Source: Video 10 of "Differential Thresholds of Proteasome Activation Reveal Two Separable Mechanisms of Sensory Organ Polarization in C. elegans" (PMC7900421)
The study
The authors film living C. elegans embryos by spinning disk confocal microscopy while the embryo begins to elongate, and ask how the mouth opening and the sensory organs of the head take shape and reach their positions. In other experiments they use laser ablation and RNAi.

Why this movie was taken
It follows cell shape and myosin in an unperturbed embryo (wild type, labelled N2), stated as lima bean to 2-fold stage, ventral up. Green is NMY-2, the non-muscle myosin II heavy chain; magenta is a plasma membrane marker (PH domain of PLCδ1). There is one panel. The authors drew white outlines around some anterior cells and a blue outline at the prospective mouth, which lies at the left end of the embryo. The printed clock runs from 00:00 to 01:16, read as hours:minutes, about 4 min per frame over 20 frames. Scale bar 5 µm. Whether frames are projections or single planes is not stated for this file.

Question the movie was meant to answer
Do cell shapes and the distribution of NMY-2 change in the anterior part of the embryo during this period, and if so how, where and when?

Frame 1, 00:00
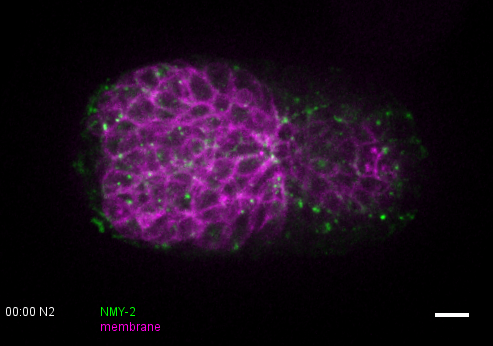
The embryo is at about the lima bean stage, seen from its ventral side, with a broad head packed with small cells and a narrower body behind it. In C. elegans at this age, precursors of neurons, sensory-organ glia, arcade cells and pharynx lie in the head, while epidermis spreads from the sides to enclose the ventral surface and later moves forward over the head. NMY-2 assembles into filaments that pull on cortical actin, so its local build-up marks where a cell could be shrinking its surface or a junction. The experiment asks whether anterior cells concentrate myosin and change shape as the mouth and sensory organs take their places.

At present the head cells are mostly rounded or polygonal, and none near the anterior end converge on an obvious common point. NMY-2 sits in scattered small foci, with no clear focus at the prospective mouth, so organised contraction there is not yet evident. Where head meets body, elongated cells taper toward the midline and NMY-2 foci cluster; this is probably the region where ventral enclosure is finishing. Further NMY-2 foci flank the body and rim the head, where membrane signal is weak, perhaps in epidermal cells expressing little membrane marker.

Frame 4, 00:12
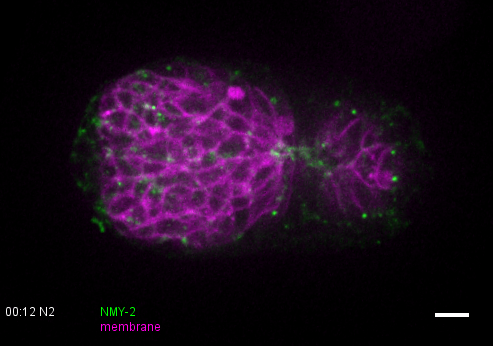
The ventral surface behind the head is closing. NMY-2 foci that lay along both sides of the anterior body draw inward over these 12 minutes, first bordering a wedge and then merging into a single midline streak running back from the head–body boundary. This fits left and right epidermal margins meeting in ventral enclosure, where other work shows actomyosin closing the posterior pocket; some of the flanking foci noted earlier were therefore probably at these margins. Myosin in underlying neuroblasts could also contribute, and a change of focal depth could exaggerate the shift. Posterior head cells now taper more sharply toward the streak's front end.

At the anterior, NMY-2 foci look sparser near the midline, with loose clusters on both sides of the head. These might be early sensory-organ assemblies, but cells do not yet converge clearly on them, and no focus marks the mouth. A rounded, membrane-rich cell at the side of the head shrinks and brightens, probably an apoptotic cell.

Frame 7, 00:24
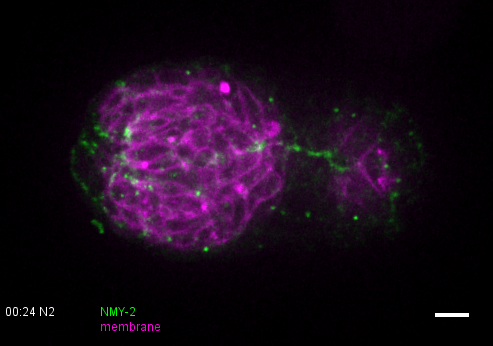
Anterior head cells are becoming polarised toward the front of the embryo, with myosin concentrating at their leading ends. Cells that were polygonal stretch along the head axis and narrow anteriorly. NMY-2, first scattered, gathers by 00:20 into a patch on each side of the midline, and by 00:24 these patches form a broken arc across the tapered cell ends, strongest on one side. The cells are probably constricting their anterior surfaces, perhaps as sensory-organ or mouth precursors, though the markers cannot identify them. Pulling by deeper tissue could also elongate them: at about this age head neurons are known to be drawn inward at the anterior and ventral midline behind the retracting pharynx (PMC7544503). No single focus marks the mouth yet.

Behind the head, the broad, punctate myosin streak narrows into a thin, nearly continuous line, as expected if the epidermal margins are sealing. A fainter row of NMY-2 foci continues forward along the ventral midline of the head, where left and right neuroblasts or epidermal margins could be meeting. The probable apoptotic cell compacts further, and several small membrane-rich bodies, possibly more cell corpses, stand out.

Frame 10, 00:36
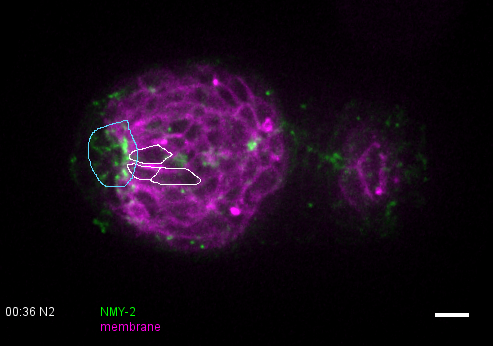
Myosin at the front of the head is becoming organised around the prospective mouth. The broken arc of NMY-2 joins by 00:28 into a nearly continuous line across the cells' anterior ends, then thickens into bright bars by 00:32–00:36. The authors' mouth outline places this line just inside its posterior border. My earlier reading of two separate paired assemblies is therefore weaker; the patches look more like parts of one shared contractile edge.

The mouth outline gets smaller between 00:32 and 00:36, and the outlined cells behind it taper at their front ends, as expected if myosin constricts those tips and draws them together. Two time points of hand-drawn outlines are limited evidence, and pushing or pulling by neighbouring tissue remains possible. Scattered NMY-2 foci within the outline lie in cells with little membrane marker.

Behind the head, the midline myosin line breaks up into faint clusters, probably because the epidermal seam has sealed and its myosin is disassembling. A compact focus persists at the head–body boundary.

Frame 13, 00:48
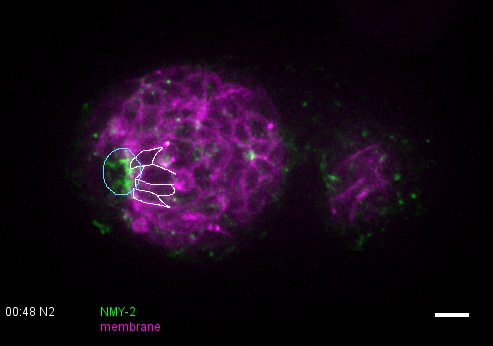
Cells around the prospective mouth draw their front ends together while myosin compacts there. By 00:40 about ten outlined cells fan around the posterior side of the mouth, each wedge-shaped with its narrow tip at the border, like half a rosette. The mouth outline shrinks from roughly 7 × 10 µm to 6 × 7 µm, losing nearly half its area, four-fifths of that by 00:44. NMY-2 condenses from bars and scattered foci into a dense patch, brightest at the cell tips; its mean level inside the outline rises by about 40% while the total does not, so existing myosin is packed more tightly. Together this fits apical constriction narrowing the mouth, although inward migration of these cells, or pushing by neighbours, could contribute. Fewer outlined cells later need not mean that cells left, because the embryo starts to roll after 00:40.

At the head–body boundary the compact NMY-2 focus persists, and by 00:48 membranes radiate from it, so cells converge there too. It may be a remnant of ventral closure or the forming excretory pore, which opens on the ventral midline in this region. Weaker NMY-2 clusters lie along the head midline between this focus and the mouth, while midline myosin behind it fades further.

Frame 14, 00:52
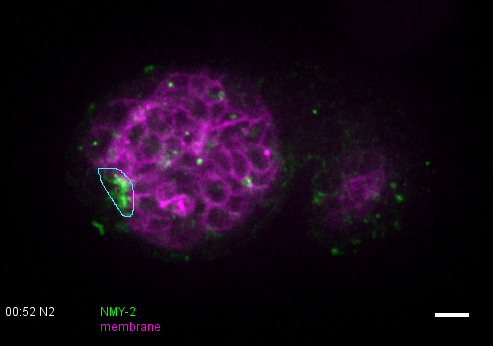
The embryo is turning about its long axis toward a side view, and the mouth's contractile patch stays intact as it is carried along. The prospective mouth moves about 2.6 µm and the compact NMY-2 focus at the head–body boundary about 4 µm, both the same way, while a membrane-rich cell behind the mouth is carried in the same direction. This is therefore body rotation rather than migration of the mouth cells. A fold between head and body now shows at the embryo's edge, as expected when a ventrally bending embryo is seen from the side. Whole-embryo rotation during morphogenesis, before muscles twitch, is known from other work (PMC5874040), so it need not mean that muscle activity has begun.

NMY-2 remains concentrated along the posterior border of the mouth as a dense, slightly bent band. The authors' outline changes from an oval to a wedge and loses about a fifth of its area, which fits continued narrowing. However, the mouth is now seen more obliquely, so I would not read this as a burst of constriction. No cells are outlined, and their tips are hard to follow.

Behind the mouth, the membrane-rich body carried along by the roll looks brighter, possibly a compacting cell corpse. The boundary focus persists, although membranes radiate from it less clearly in this view.

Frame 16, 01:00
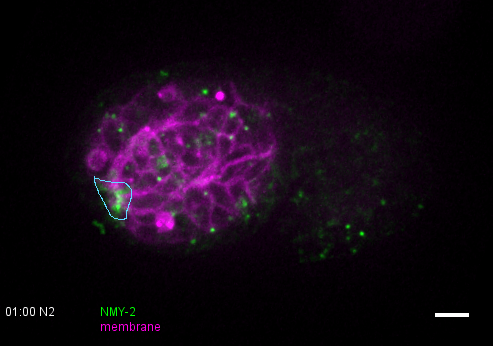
The embryo completes most of its turn onto its side while the mouth keeps its myosin patch and its overall size. Membranes deep in the head shift by about 3–4 µm but the mouth by only about 1 µm, and the fold between head and tail becomes a sharp cleft at the ventral edge, showing that the embryo is bent ventrally.

The authors' mouth outline covers about the same area as before, so narrowing has slowed or paused, though the oblique view limits that reading. Inside it, the brightest NMY-2 region shrinks by about a third but is not clearly dimmer on average, and membrane signal overlaps it from 00:56. This could be constricted ends of membrane-rich cells gathering where myosin was densest, but rotation could equally superimpose them. Behind the mouth, stretched cells now lie nearly parallel, pointing into it.

A thick membrane band arcs back from the mouth along the side away from the cleft, and another crosses the posterior head with tapered cells along it. These may be bundled cell processes or tissue borders, newly exposed by the roll; the marker cannot tell. The suspected corpse behind the mouth rounds into a compact, bright body, strengthening that interpretation.

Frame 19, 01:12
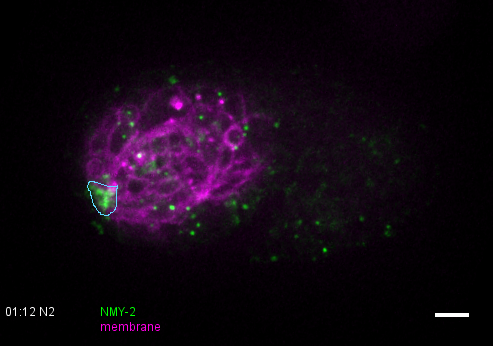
The embryo is now elongating on its side: the tail end, folded under the head, advances forward by about 4 µm along the ventral cleft, and the head becomes slightly narrower. Early elongation is known to be driven mainly by actomyosin contraction in the lateral epidermis (PMC6027879), but no contractile array shows here. The roll that dominated earlier has nearly stopped, with shifts of less than half a micrometre per frame, so changes from here on are less confounded by it.

The mouth-forming cells keep their contractile patch as the opening becomes more compact and moves about 1.5 µm forward. The authors' outline ends roughly a quarter smaller in area, but the view is oblique, so this is at most slow narrowing. NMY-2 is dense at 01:12 and fills much of the outline, while membrane signal, strongest there at 01:04, retreats to its posterior edge, so cell tips are not clearly filling the mouth.

Behind it, head cells stretch further. Membranes gather at a sharp posterior convergence by 01:04, and curved bands frame elongated cells between this point and the mouth. Elongation may be stretching anchored cells, perhaps neurons with processes or pharyngeal precursors. The suspected corpse shrinks by 01:08 and is gone by 01:12; it could have been engulfed and broken down or have left the imaged depth.

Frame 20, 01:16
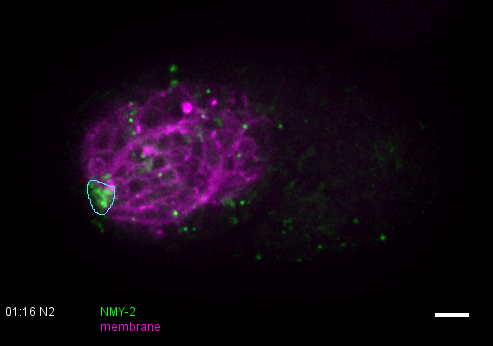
The prospective mouth is holding its contractile state while the body goes on elongating. Its outline stays about 4 × 5 µm and moves less than 0.5 µm, a change too small to count as further narrowing. NMY-2 remains dense inside as one connected, uneven patch, with membrane still confined to the posterior corner, so cell tips are not visibly filling the opening. Over the time the outline is drawn, most of the narrowing came between 00:32 and about 00:52, alongside myosin condensation. That timing fits constriction by myosin but does not prove it. The folded tail advances about another 2 µm under the head, so elongation proceeds without visible change at the mouth.

Behind the mouth, cells remain stretched and nearly parallel, with straight membranes running back from it. The sharp posterior convergence I described now looks more like part of a thick membrane band curving across the head, which with the other band almost encloses these cells. At this age it could be bundled neuronal processes, perhaps the early nerve ring, whose assembly begins between bean and comma stages (PMC5874040), or a pharyngeal boundary; the marker cannot decide. A membrane-rich body on the far side rounds up, probably a cell corpse.

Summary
The embryo closes its ventral surface while anterior head cells polarise around the future mouth, then turns onto its side and elongates. NMY-2, which can pull on cortical actin, starts in scattered foci (00:00). Behind the head, it gathers into a midline streak by 00:12, thins to a line by 00:24 and then fades, as expected if the epidermal margins meet and seal; epidermal NMY-2 is known to peak when pocket cells meet and then drop (PMC7710025). In the head, cells lengthen and taper forward as NMY-2 forms a broken arc across their anterior ends (00:20–00:24), then a line and bars (00:28–00:36). By 00:40 about ten wedge-shaped cells fan around the posterior side of the mouth, and NMY-2 condenses at their tips. The mouth outline shrinks from about 8 × 12 µm when first drawn (00:32) to 7 × 10 at 00:36, 6 × 7 by 00:48 and 4 × 5 by the end. The embryo rolls to a side view between about 00:44 and 01:00, so later sizes are less certain. From 00:52 to 01:16 its folded tail advances about 8 µm under the head, partly during the roll, showing elongation. The mouth keeps dense NMY-2 to 01:16, while cells behind it stay stretched. Apical constriction probably helps narrow the mouth, but pulling by the retracting pharynx, pushing by neighbours and active cell migration remain possible.

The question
Yes, both change, and the movie answers this partly. Scattered NMY-2 (00:00) becomes an anterior arc (00:24), bars (00:36) and a dense patch at the mouth (00:48–01:16). From 00:36 to 00:48 its mean level inside the outline rises by about 40% without a rise in total, so myosin is concentrated as the opening shrinks. Rounded or polygonal cells elongate by 00:24 and become wedges with tips toward the mouth by 00:40–00:48. What, where and when are fairly clear until 00:48. Afterwards, rolling, oblique viewing and missing cell outlines make cell shape hard to follow, although the myosin patch clearly persists. The movie does not identify the cells, show their far-side counterparts or prove that myosin causes narrowing. It comes from one embryo with hand-drawn outlines.

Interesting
1. A compact NMY-2 focus persists at the head–body boundary after the midline myosin fades, with membranes radiating from it at 00:48. After the roll it sits ventrally just ahead of the fold, close to where the authors' PAR-6 movie marks the excretory pore. It may be that pore forming, or a remnant of ventral closure. The focus is fairly certain, its identity is not. Excretory and junction reporters alongside NMY-2 would distinguish them.

2. The converging cells visibly form only a half-rosette here. The viewing angle probably explains much of this, because in the authors' head-on movie of other embryos tubulin-rich processes and membranes converge on the mouth from all around. Which cells supply the myosin in the weakly membrane-labelled mouth remains open. Labelling NMY-2 in one group at a time, seen end-on, would show this.

3. Thick membrane bands nearly enclose the stretched cells at 01:16. They may be early nerve-ring processes or a pharyngeal boundary. The bands are clear, but their identity is a guess and rolling may simply have exposed them. Neuronal and pharyngeal reporters in complete z-stacks would test this.

